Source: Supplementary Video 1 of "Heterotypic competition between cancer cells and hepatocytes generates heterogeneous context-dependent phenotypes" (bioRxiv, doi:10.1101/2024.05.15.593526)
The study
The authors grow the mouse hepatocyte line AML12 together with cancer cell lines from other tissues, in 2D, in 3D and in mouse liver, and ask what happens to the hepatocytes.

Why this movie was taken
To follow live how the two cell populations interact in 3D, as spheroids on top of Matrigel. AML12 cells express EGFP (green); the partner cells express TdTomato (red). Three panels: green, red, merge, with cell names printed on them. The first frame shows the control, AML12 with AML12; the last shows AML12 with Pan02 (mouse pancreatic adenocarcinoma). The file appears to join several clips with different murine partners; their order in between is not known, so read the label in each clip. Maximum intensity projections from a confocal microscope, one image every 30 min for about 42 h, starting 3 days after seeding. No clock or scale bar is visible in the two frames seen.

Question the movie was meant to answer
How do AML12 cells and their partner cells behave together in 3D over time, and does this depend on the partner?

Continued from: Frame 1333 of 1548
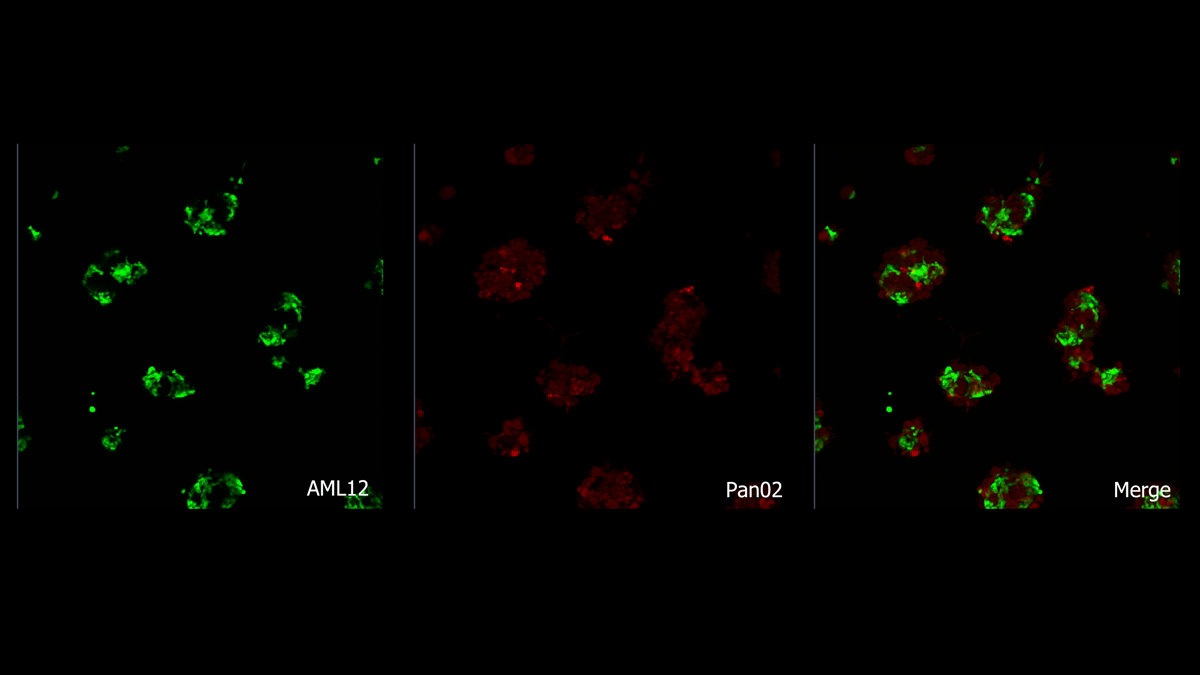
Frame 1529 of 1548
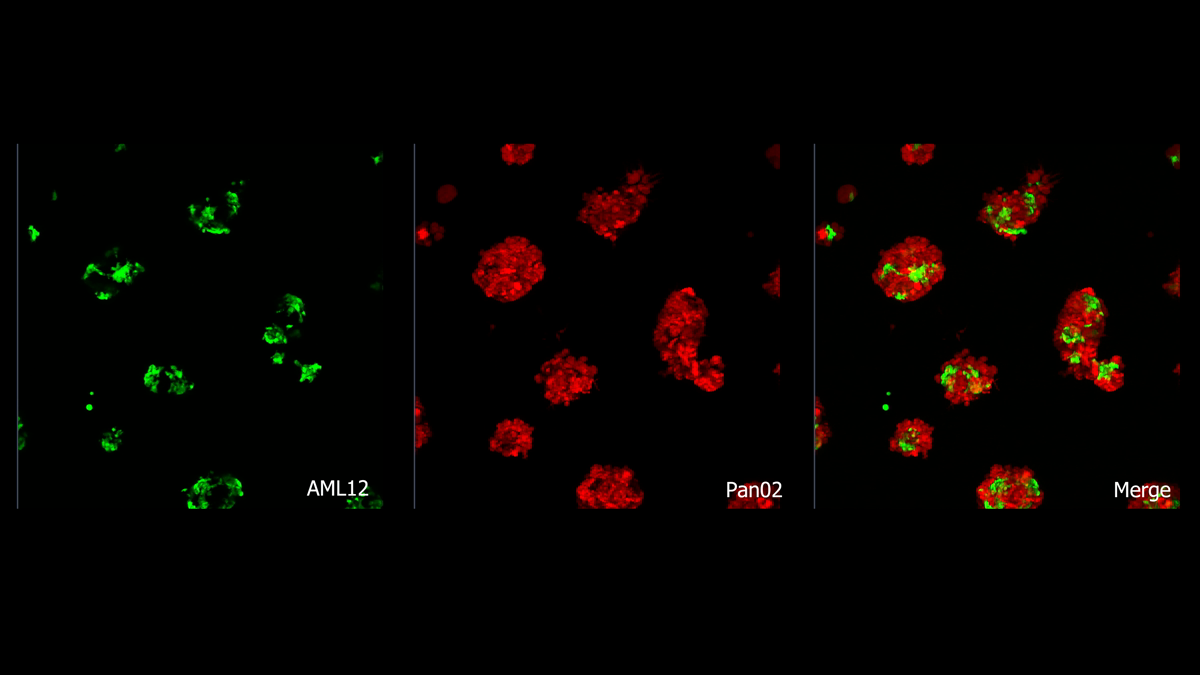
The Pan02 cells are consolidating their spheroids, while the hepatocytes inside some of them slowly lose ground. A branched Pan02 process reaching from one central spheroid into the gel shortens from early in the interval, to roughly half by the middle and to a stub by the end. Small bodies remain in the gap, some of them there from the start. The small spheroid below pulls in its projections and rounds up. The trailing string fills out against its spheroid instead of dispersing, so my suggestion of early migration there is weakened. The bent spheroid broadens but does not straighten fully. Cohesion and cortical tension, with some division, probably drive this; TdTomato brightens fastest early, well ahead of any widening.

AML12 patches keep their positions but cover about a tenth less area overall. The loss is uneven: two large spheroids lose between a tenth and a fifth, the patch at the field edge fades almost completely beside Pan02 cells, and the others hold. The patches that remain are no dimmer, which argues against bleaching and fits compression of hepatocytes into tighter patches, loss of some cells, or both. The two tiny AML12-only bodies persist, too little for comparison. Any elimination is partial, unlike the stable coexistence in the control.

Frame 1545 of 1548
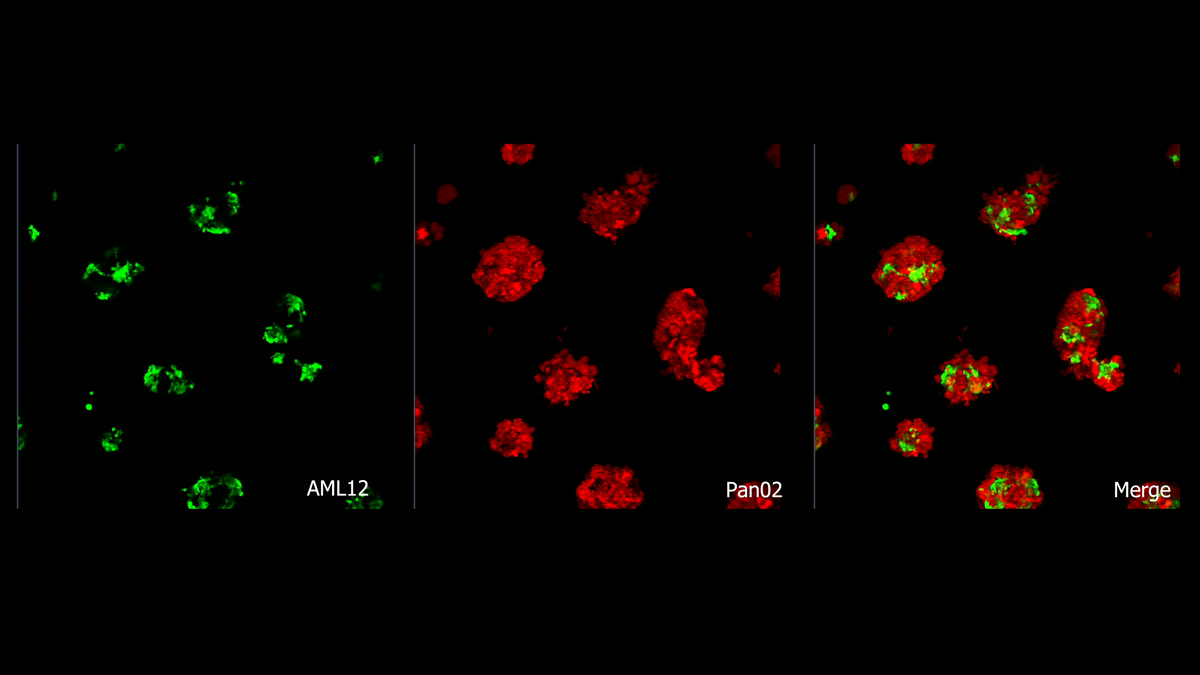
The Pan02 and AML12 cells show no clear change over what is probably about three hours, so the Pan02 culture ends with both populations still sharing spheroids. Pan02 cells keep their lumpy outlines. The bent spheroid stays bent, and the string beside the uppermost spheroid neither disperses nor is drawn in. Cohesion and anchorage to the gel probably now balance, with any division too slow to register. The faint Pan02 bodies left in the gap do not regrow a process, so its withdrawal looks lasting; they may be detached cells or debris.

AML12 arcs and fragments hold their positions and shapes, including those stretched around Pan02 cells, and both tiny AML12-only bodies persist. The earlier shrinkage is therefore gradual, not a late wave of lysis. The control stayed well mixed, while several tumour partners surrounded, dispersed or compressed the hepatocytes in different ways. Projected EGFP alone cannot say how much of a smaller patch is death and how much is compression or a change in depth.

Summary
AML12 hepatocytes and their partners were already clustered on Matrigel at each clip's start, 3 days after seeding. Cohesion, growth and traction probably shaped what followed. Times are estimates, assuming each clip spans about 42 h. EGFP- and TdTomato-AML12 cells shared stable spheroids throughout the control, without sorting. Cancer partners reorganised the hepatocytes differently. 4T1 cells rimmed several spheroids at the start, connected them by about 15 h and spread as a sheet through the rest of the clip, scattering AML12 cells at patch margins and gathering in isolated ones. B16 aggregates widened and merged around slowly shrinking AML12 clumps. CT26 cells bridged clusters around 20 h and kept most hepatocytes, although one AML12 body lost most of its EGFP as CT26 cells reached it. LLC spheroids drew in protrusions from about midway, with local AML12 fading in the first 12 h. MC38 cells interleaved with branched AML12 networks and, from about 12 h, pulled a neighbouring cluster in. Pan02 spheroids gradually withdrew a process, and AML12 patches shrank in some of them. EGFP persisted in every culture.

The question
The movie answers this partly. It shows clearly that organisation depends on the partner: stable mixing in the control (1–213), rim then invasive sheet with 4T1 (225–437), merging aggregates with B16 (445–641), bridged mixed clusters with CT26 (669–865), consolidation with LLC (889–1085), interleaving with MC38 (1113–1325), and enclosed hepatocyte patches with Pan02 (1333–1529). It does not establish elimination. Over a whole clip the area carrying EGFP rose by about 6% in the control, 8% with MC38, 18% with LLC, 21% with CT26 and 30% with 4T1, and fell by about 12% only with B16 and Pan02. These are not cell counts: spreading and reporter brightening, seen in the control too, enlarge the area, and compression reduces it. Early mixing before day 3, seeding ratios and replicate cultures are not shown, so ranking partners is unsafe. In mixed liver organoids, intestinal cancer cells first compact and arrest liver progenitors without added apoptosis, and only differentiated cells are killed later [PMC11068562]; slow shrinkage without a wave of death would fit such an early stage.

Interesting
First, AML12 cells are branched inside MC38 clusters (1113) but round in nearby AML12-only bodies, some of which stayed round against an MC38-rich cluster (1281). Distortion may need intercalation or prolonged contact, not just diffusible signals. I am fairly sure of the pattern, unsure of the cause. Conditioned medium, transwells and E-cadherin staining would test it.

Second, AML12 cells elongate and scatter within the invasive 4T1 mass (437) while other 4T1 spheroids stay compact. The hepatocytes may be dragged, or may become migratory through an EMT-like change; gel thickness or spheroid size may decide where 4T1 cells spread. Scattering is clear; its mechanism is a guess. Single-cell tracking with matrix beads, vimentin staining and blocking 4T1 contractility could separate these.

Third, one round AML12 body lost about three quarters of its EGFP in some six hours as CT26 cells spread over it (between 811 and 844). It is the clearest candidate for local hepatocyte elimination in the movie, but a single case; a shift in depth or light scattering is possible. A live caspase reporter with full z-stacks would decide.

